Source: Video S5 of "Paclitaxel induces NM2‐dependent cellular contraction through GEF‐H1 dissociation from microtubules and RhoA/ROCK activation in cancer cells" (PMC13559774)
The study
The authors treat cultured cancer cells with drugs that act on microtubules or on tubulin acetylation, and study microtubules, the RhoA activator GEF-H1 and cell contractility.

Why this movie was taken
It is a vehicle (DMSO) control for the drug movies. Human U2OS osteosarcoma cells on fibronectin express GFP-GEF-H1 (green) and mCherry-α-tubulin (magenta, microtubules). By the caption, the tubulin is the K40R mutant, which cannot be acetylated at lysine 40. Unsure: the file number and length could also fit the matching DMSO movie with normal tubulin (Video S1). Live TIRF microscopy, which shows only a thin layer next to the coverslip; single two-colour panel. The methods give one image every 30 s; 200 frames. DMSO is added at time 0; the label "DMSO" is absent in the first frame and present in the last, and probably marks its addition. No clock or scale bar is visible in these two frames.

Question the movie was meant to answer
Do the GEF-H1 and microtubule signals change in pattern or brightness over time with vehicle alone?

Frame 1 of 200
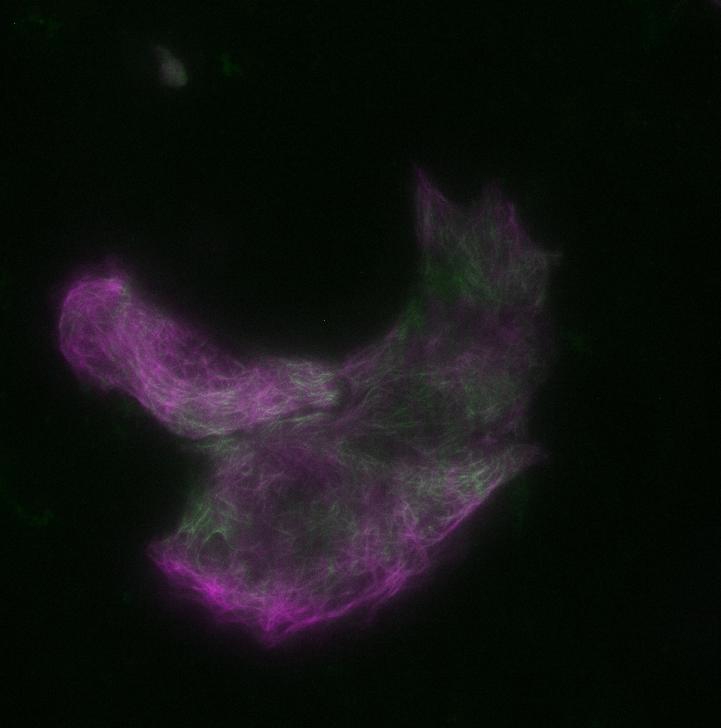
These U2OS cells hold the RhoA activator GEF-H1 on their microtubules, which from other work keeps it largely inactive. When microtubules release it, GEF-H1 can load RhoA with GTP, and RhoA then drives myosin II contraction through ROCK. Acetylation of α-tubulin lysine 40, inside the microtubule lumen, marks long-lived microtubules and may influence this release. The tagged tubulin, K40R by the caption, puts unacetylatable subunits into the lattice, although endogenous tubulin probably remains too. The experiment asks whether vehicle alone shifts GEF-H1 or the microtubules; this frame is the baseline, apparently before DMSO.

About three touching cells are spread on fibronectin, with dense, curving microtubule arrays and no sign of collapse. GEF-H1 lies along filaments, so a good part of it is microtubule-bound, but its share varies: it is prominent on interior bundles, at the tapered end of the elongated cell and on looping filaments near one flank of the broad cell. Tubulin dominates that cell's convex outer margin. Elsewhere GFP-GEF-H1 decorates most U2OS microtubules but avoids acetylated, stable ones (PMC13751295), so microtubule state could set this difference, though nothing here reports it and brightness in TIRF also depends on closeness to the coverslip. The elongated cell's stronger tubulin signal probably reflects higher expression. RhoA activity and contractile force are not reported directly.

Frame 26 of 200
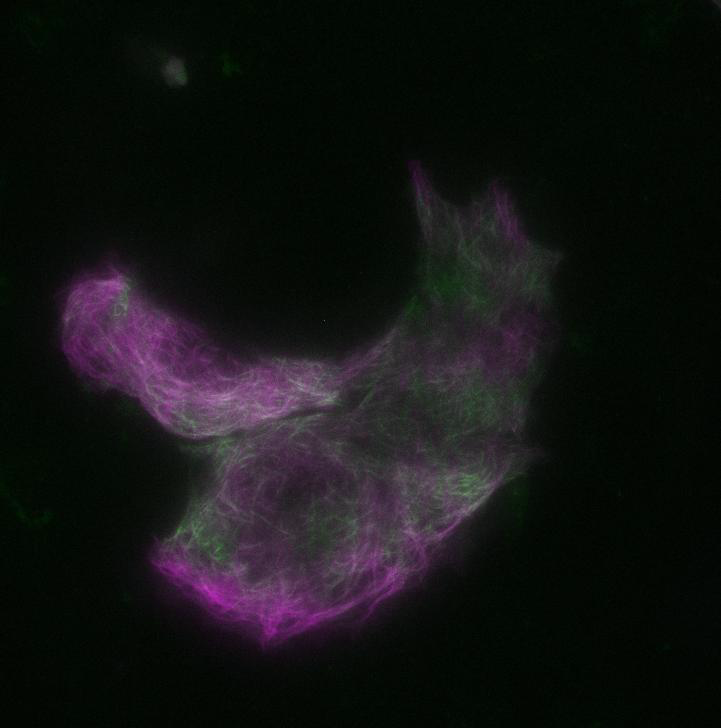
The cells keep remodelling their microtubules over about 12.5 minutes while GEF-H1 stays largely on the network. No DMSO label is visible yet, so this probably still shows baseline behaviour. Individual filaments bend and rearrange, probably through dynamic growth and shrinkage plus motor and actomyosin forces, yet the cell outlines barely move, with no sign of a strong contraction.

GEF-H1 is redistributed locally: at the broad cell's flank the looping filaments are lost early, and the signal gathers into a short, bright cluster nearer the margin. This could be GEF-H1 carried along as its microtubules bend, exchange between filaments, or filaments moving closer to the coverslip. The convex margin stays tubulin-rich and GEF-H1-poor throughout, so that difference is a lasting regional feature, whatever the microtubules' age. One pointed protrusion of the upper cell becomes slimmer and richer in tubulin, probably as microtubules bundle inside it.

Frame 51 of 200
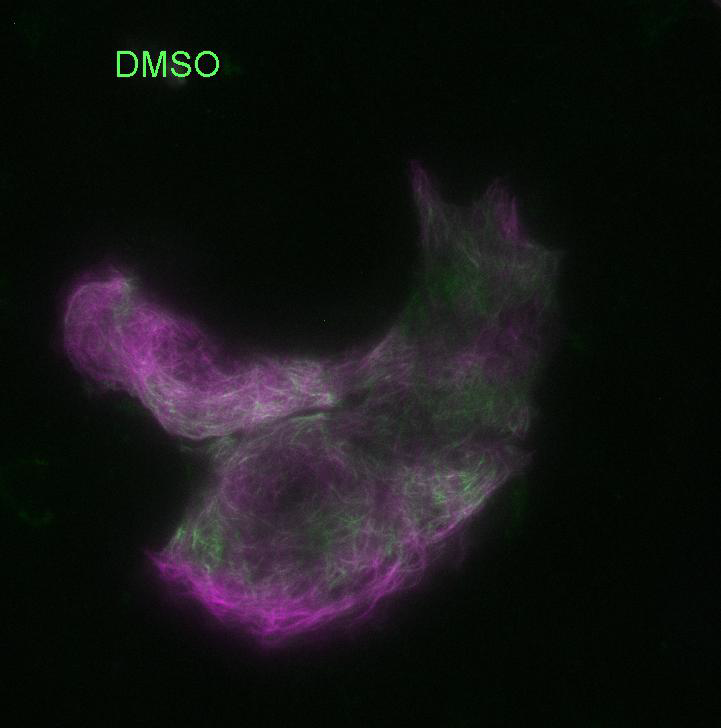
The cells stay in a dynamic steady state up to DMSO addition: the label appears only now, around 25 minutes, so almost all of this interval is baseline, as the last note suspected, and any vehicle effect can only be judged from here on. GEF-H1 remains on short filaments in the same two regions of the broad cell, the flank cluster and the patch near its opposite end. Individual filaments there rearrange and vary in brightness, so these pools probably persist while their microtubules turn over or move in and out of the thin TIRF layer. No general release of GEF-H1 is evident; instead both markers have brightened slightly since the first minute, by about 7% for GEF-H1 and 11% for tubulin, perhaps because the cells settle closer to the coverslip or still express more protein.

The broad cell remodels its edge only modestly. The pointed tip of its tubulin-rich margin becomes blunter, and its free flank, almost still for over 20 minutes, begins to draw inward in the last three minutes or so. Local actomyosin tension or loss of adhesion could do this, but neither is labelled. The inward movement starts just before the label, so DMSO is unlikely to have set it off.

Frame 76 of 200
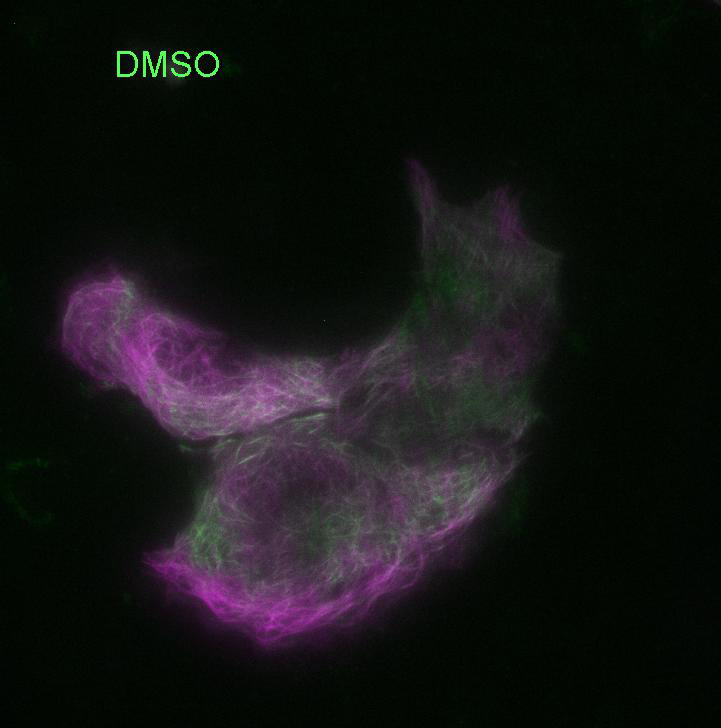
The network shows no wholesale response in about 12.5 minutes of vehicle: microtubules keep bending and rearranging, and GEF-H1 stays as strongly filament-associated as before. Within the broad cell, though, the GEF-H1-rich pools become less concentrated. The bright short filaments at its opposite end fade within the first several minutes, while the flank cluster loosens into a finer mesh that later stretches along the free edge. GEF-H1 may be exchanging between microtubules as they turn over, or its filaments may be leaving the thin TIRF layer. Bleaching is an unlikely cause, because both markers keep brightening slightly over the network as a whole. Similar local reshuffling occurred before DMSO, so this is weak evidence for a vehicle effect.

The same cell's free flank now draws inward steadily, by roughly 2% of the cell's width, continuing the movement that began shortly before the label and leaving the tubulin-rich corner as a sharper point. That corner probably stays anchored while edge tension pulls the flank in, though adhesions and myosin are unlabelled. The convex margin remains GEF-H1-poor, and the neighbouring cells largely keep their outlines, arguing against generalised contraction.

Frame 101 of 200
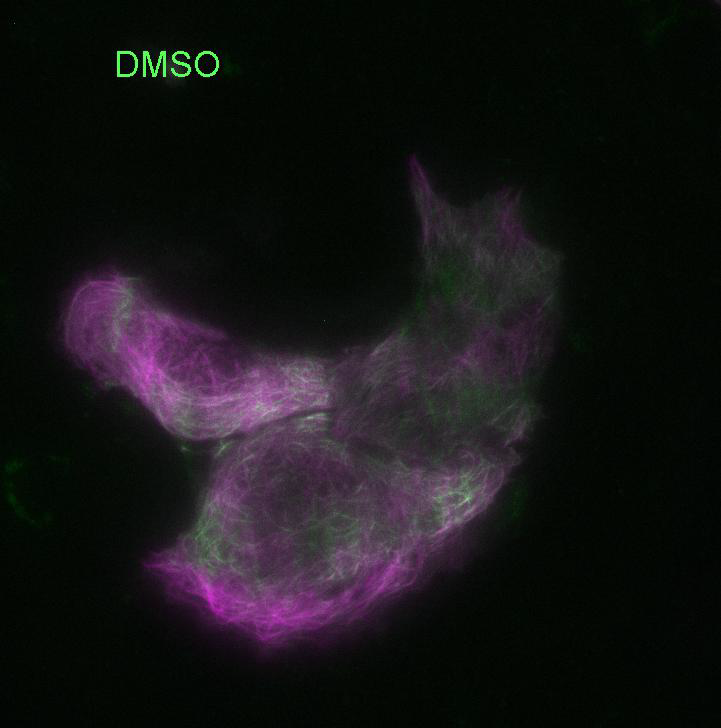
The cells hold their steady state through about 25 minutes of vehicle, with GEF-H1 binding shifting locally but not falling across the network. In the broad cell the two peripheral pools now change independently: GEF-H1 regathers on short, bright filaments at the end opposite the flank, while the flank mesh brightens midway and then dims again. The recovery at the first site shows that the fading I described earlier was reversible there, so bleaching alone cannot explain it. GEF-H1 probably rebinds as microtubules turn over and bundle, or its filaments re-enter the TIRF layer; tubulin also looks somewhat stronger there, which fits either.

Contractile shape change is minimal. The broad cell's flank has nearly stopped drawing inward, its tubulin-rich corner holds its position, and its convex margin remains GEF-H1-poor. The upper cell's pointed protrusion becomes slightly sharper, probably around bundled microtubules. Such uncoordinated changes, much like those before DMSO, argue against a vehicle-triggered GEF-H1 release, though RhoA activity itself is unmeasured.

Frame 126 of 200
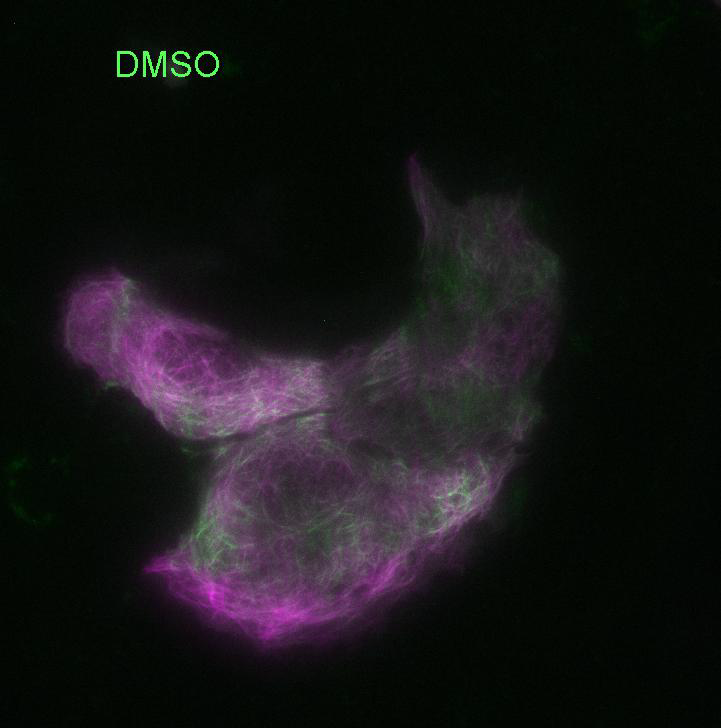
The cells remain in the same steady state after roughly 37 minutes of vehicle: microtubules keep rearranging, and GEF-H1 stays on filaments with no network-wide release. In the broad cell, the flank mesh regains GEF-H1 signal and keeps it through the interval, reversing its last dimming, while the opposite pool persists as its short, bright filaments change arrangement. Both sites therefore seem to be favoured regions for microtubule-bound GEF-H1, probably outlasting individual filaments, although closeness to the coverslip could also favour them.

The clearest remodelling is in the elongated cell, where a dense, curved microtubule band gradually loosens into a more tangled mesh, probably through sliding, bending and turnover. The upper cell's shorter protrusion loses tubulin and blunts slightly, whereas its longer one persists, so this looks like local edge turnover. The broad cell's corner and GEF-H1-poor convex margin hold, which gives no sign of increased contractility.

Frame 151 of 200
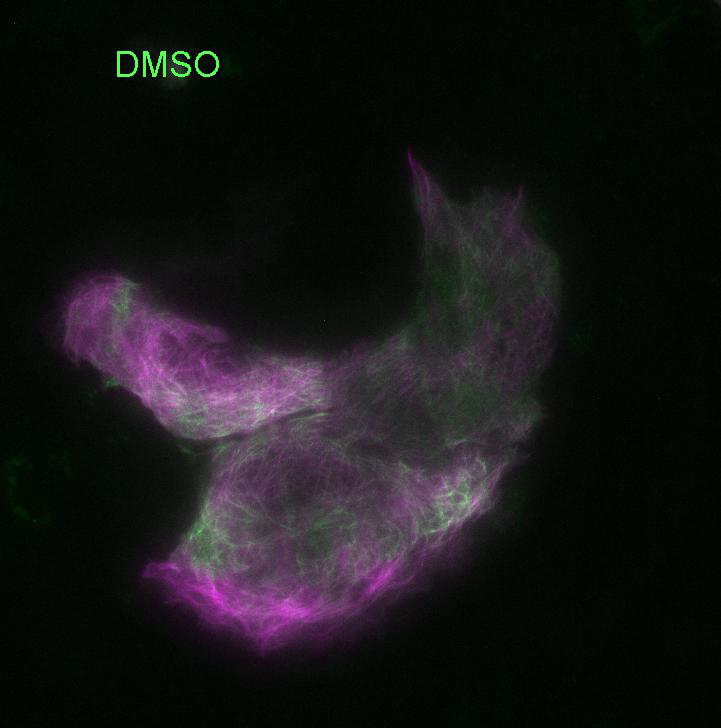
The cells still show no network-wide response after about 50 minutes of vehicle: GEF-H1 stays on filaments while the microtubules beneath it keep rearranging. In the broad cell, both peripheral pools persist. The flank mesh gradually draws together into a denser patch against the free edge, while the opposite pool keeps its short, bright filaments in changing arrangements. Faint GEF-H1-bearing filaments also become easier to follow in this cell's interior, some seeming to radiate from a central patch, perhaps because they have moved closer to the coverslip. None of this looks like release into the cytoplasm.

The upper cell rebuilds its shorter protrusion as a tubulin-rich spike late in the interval, reversing the blunting I noted before, and its longer protrusion sharpens too. Microtubules probably re-enter and bundle in these protrusions. This reversal supports local edge turnover rather than progressive retraction. The GEF-H1-poor convex margin and the overall cell outlines largely hold, so there is still no sign of increased contraction.

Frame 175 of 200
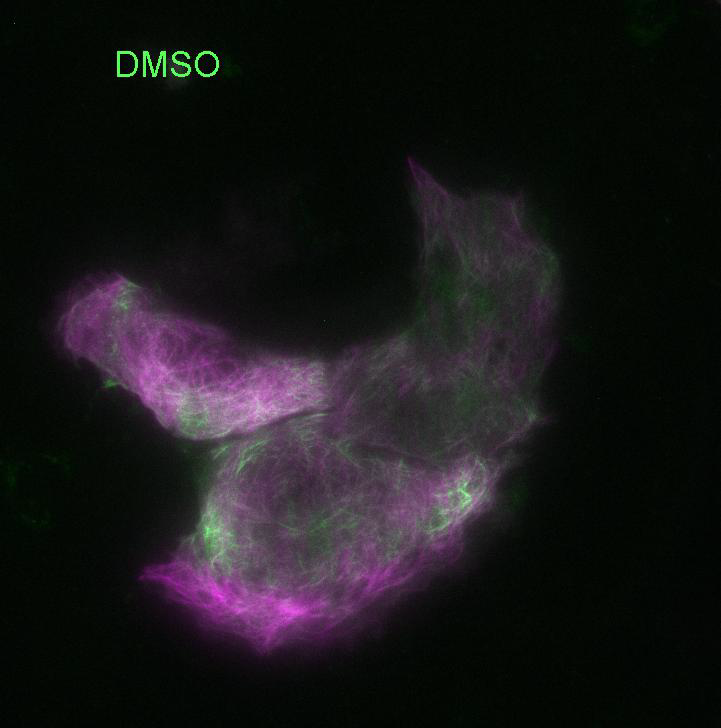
The cells continue in their steady state about an hour into vehicle, but GEF-H1 becomes more concentrated at a few edge sites while staying on filaments. In the broad cell, the flank pool tightens late in the interval into a compact bright patch against the free edge, and the opposite pool narrows to a few intense filaments. Short GEF-H1-rich filaments also build up gradually near its border with the elongated cell, which gathers its own small patch along the facing edge. In the notch between these two cells, where thin strands already crossed the gap, a faint GEF-H1-bearing sheet brightens, probably a thin part of the broad cell reaching its neighbour. GEF-H1 probably accumulates as microtubules bundle or curve at these sites, though closer contact with the coverslip could add signal.

The broad cell's flank, still since early in the vehicle period, draws inward again in the last few minutes while its corner holds, so local edge tension may be rising. Part of its convex margin loses a dense tubulin band, making that tubulin-rich zone less uniform than before. The upper cell's shorter protrusion blunts once more and its longer one shortens slightly, consistent with recurrent edge turnover. These changes remain local, with no general contraction or GEF-H1 release.

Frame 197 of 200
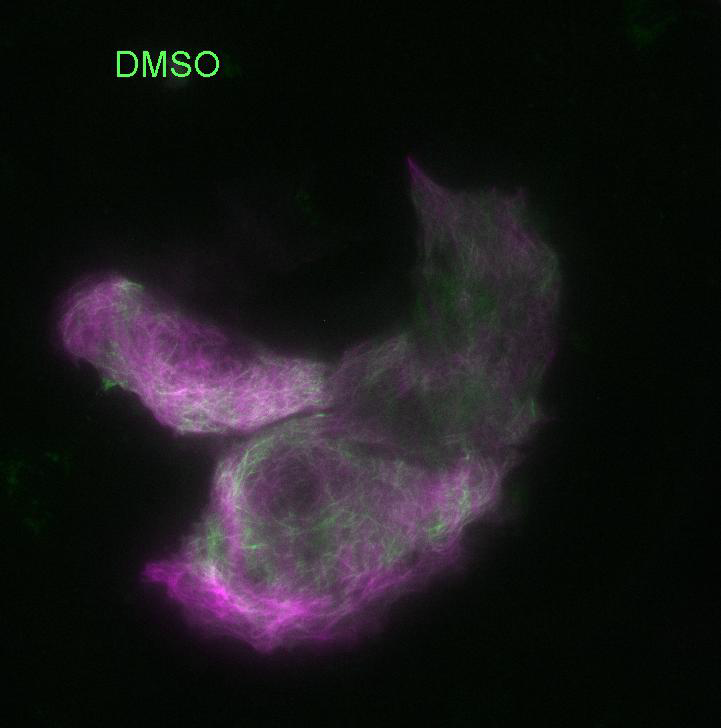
The broad cell and the elongated cell abruptly lose a thin link between them about 65 minutes into vehicle, and their facing edges spring apart. Within about 1.5 minutes the faint GEF-H1-bearing sheet in the notch disappears and both edges draw back in opposite directions, the broad cell's upper flank most, opening the outer part of the cleft while the cells stay in contact further along it. Recoil on both sides at once suggests that an attachment under tension gave way; a burst of contraction could also have pulled it loose, but neither adhesion nor myosin is labelled.

In the same 1.5 minutes a tubulin-rich band appears just inside the flank's edge, and the compact GEF-H1 patch there disperses into weaker filaments beside it. The band then persists. Microtubules were probably swept together as the edge recoiled, or pressed into the TIRF layer. The broad cell's total GEF-H1 signal does not change measurably across the event, so the protein is mostly redistributed; a small local release cannot be excluded. The elongated cell's own patch fades over the next several minutes and the opposite pool dims gradually, while the GEF-H1-rich filaments near the border largely remain. The overall outlines hold, so vehicle permits sudden local remodelling without network-wide GEF-H1 loss or general contraction.

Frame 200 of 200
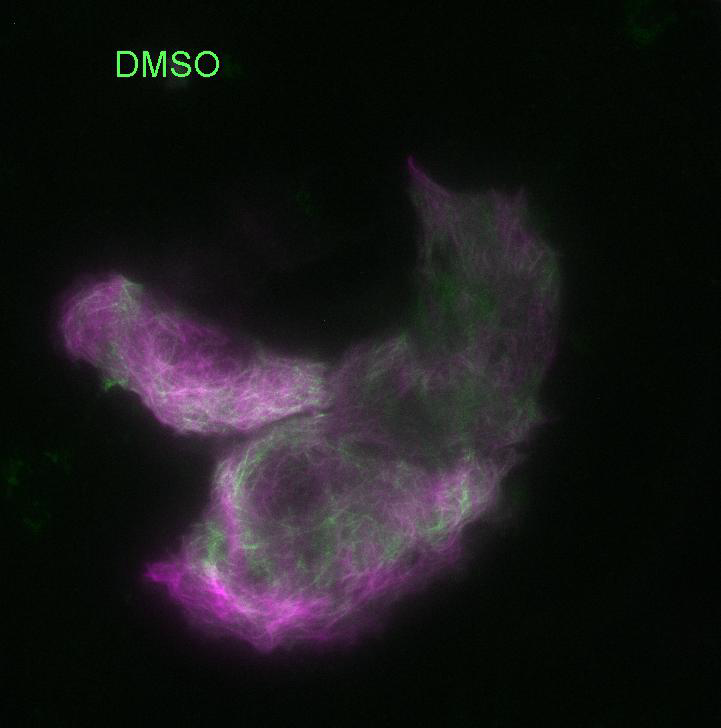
The cells stay in their steady state over this last 1.5 minutes, and the new flank arrangement in the broad cell holds. Its tubulin-rich band stays just inside the free edge, with weaker GEF-H1-bearing filaments on both sides, and the cleft beside the elongated cell neither closes nor clearly widens. The sudden reorganisation has therefore settled without spreading into a wider retraction. At the opposite pool, GEF-H1-bearing filaments shift slightly and brighten again, probably through continued microtubule bending and turnover or movement within the TIRF layer.

After about 75 minutes of vehicle, GEF-H1 still decorates interior and peripheral microtubules, and the convex margin is still largely GEF-H1-poor. Across the movie its pattern fluctuates locally, while both markers brighten slowly and steadily, GEF-H1 by about 40% and tubulin by about 36%, from before DMSO to the end. Cells settling closer to the coverslip or continued expression could cause this rise; nothing ties it to vehicle. No network-wide release, microtubule loss or general contraction is visible. That is the background a drug effect must exceed, although this is one small group of cells, and RhoA activity and force were not measured.

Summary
U2OS microtubules bind GEF-H1, which from other work keeps it largely inactive; release lets it activate RhoA and myosin contraction. Here three or so touching cells keep GEF-H1 largely on filaments for about 100 minutes while the microtubules bend and rearrange, and both markers slowly brighten throughout. During the roughly 25-minute baseline, GEF-H1 regroups near the broad cell's free flank, which starts drawing inward about three minutes before the DMSO label and stops about 17 minutes after it. Two peripheral GEF-H1 pools in that cell fade and recover separately, and the elongated cell's curved microtubule band loosens by about 62 minutes. The pools and a border site become more concentrated by about 87 minutes. At about 90 minutes, a thin GEF-H1-bearing sheet between the flank and the elongated cell is lost and both edges recoil; within the same 1.5 minutes a tubulin-rich band forms along the flank and its GEF-H1 patch disperses. The band persists to the end. The convex margin stays largely GEF-H1-poor, and the overall outlines mostly hold.

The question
Patterns change locally, and brightness drifts: over a fixed cell area GEF-H1 rises about 40% and tubulin 36%, with similar slopes before and after DMSO (frames 2–50, 51–200). The other DMSO movie (normal tubulin) instead dims by about 15% after its first few minutes, so the drift is probably cell height, focus or expression rather than vehicle. GEF-H1's filament contrast does not step down at the label (frames 51–101), whereas the same measure falls by about a quarter within 25 minutes in the K40R paclitaxel movie, with tubulin contrast nearly unchanged. By the end it has slipped by about 15% here, but tubulin contrast slips equally, which is not a GEF-H1-specific release. The flank reorganisation (frames 179–182) is the largest sudden change; its 65-minute delay and confinement to one site argue against a direct DMSO effect. The movie answers the question partly: general release, microtubule loss or contraction are unlikely, but it shows few cells in TIRF, without an untreated control of equal length.

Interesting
1. The broad cell keeps GEF-H1-rich pools at its flank and opposite end while filaments rearrange, suggesting favoured regions for binding or bundling. I am moderately sure the regions persist, but not of the cause. Photobleaching recovery with EB3 and adhesion markers, plus confocal height measurements, could test this.

2. The same cell's convex margin has abundant tubulin but little GEF-H1 throughout, and a pointed corner of the other DMSO cell looks alike. In U2OS cells GEF-H1 avoids acetylated, stable microtubules (PMC13751295), so lattice state or competing proteins could set this difference. The pattern is clear, the explanation speculative. Staining endogenous GEF-H1 and tubulin modifications, with a microtubule-binding control protein, would test it.

3. The link between the flank and its neighbour gives way, and both edges recoil, after GEF-H1 has gathered beside it for over ten minutes. Local GEF-H1 activity could have raised tension until the link failed, or ordinary edge tension broke it and the recoil rearranged the filaments. The recoil is clear; causality is uncertain. A RhoA biosensor, myosin imaging and traction microscopy at faster intervals, with and without ROCK inhibition, could establish the order.

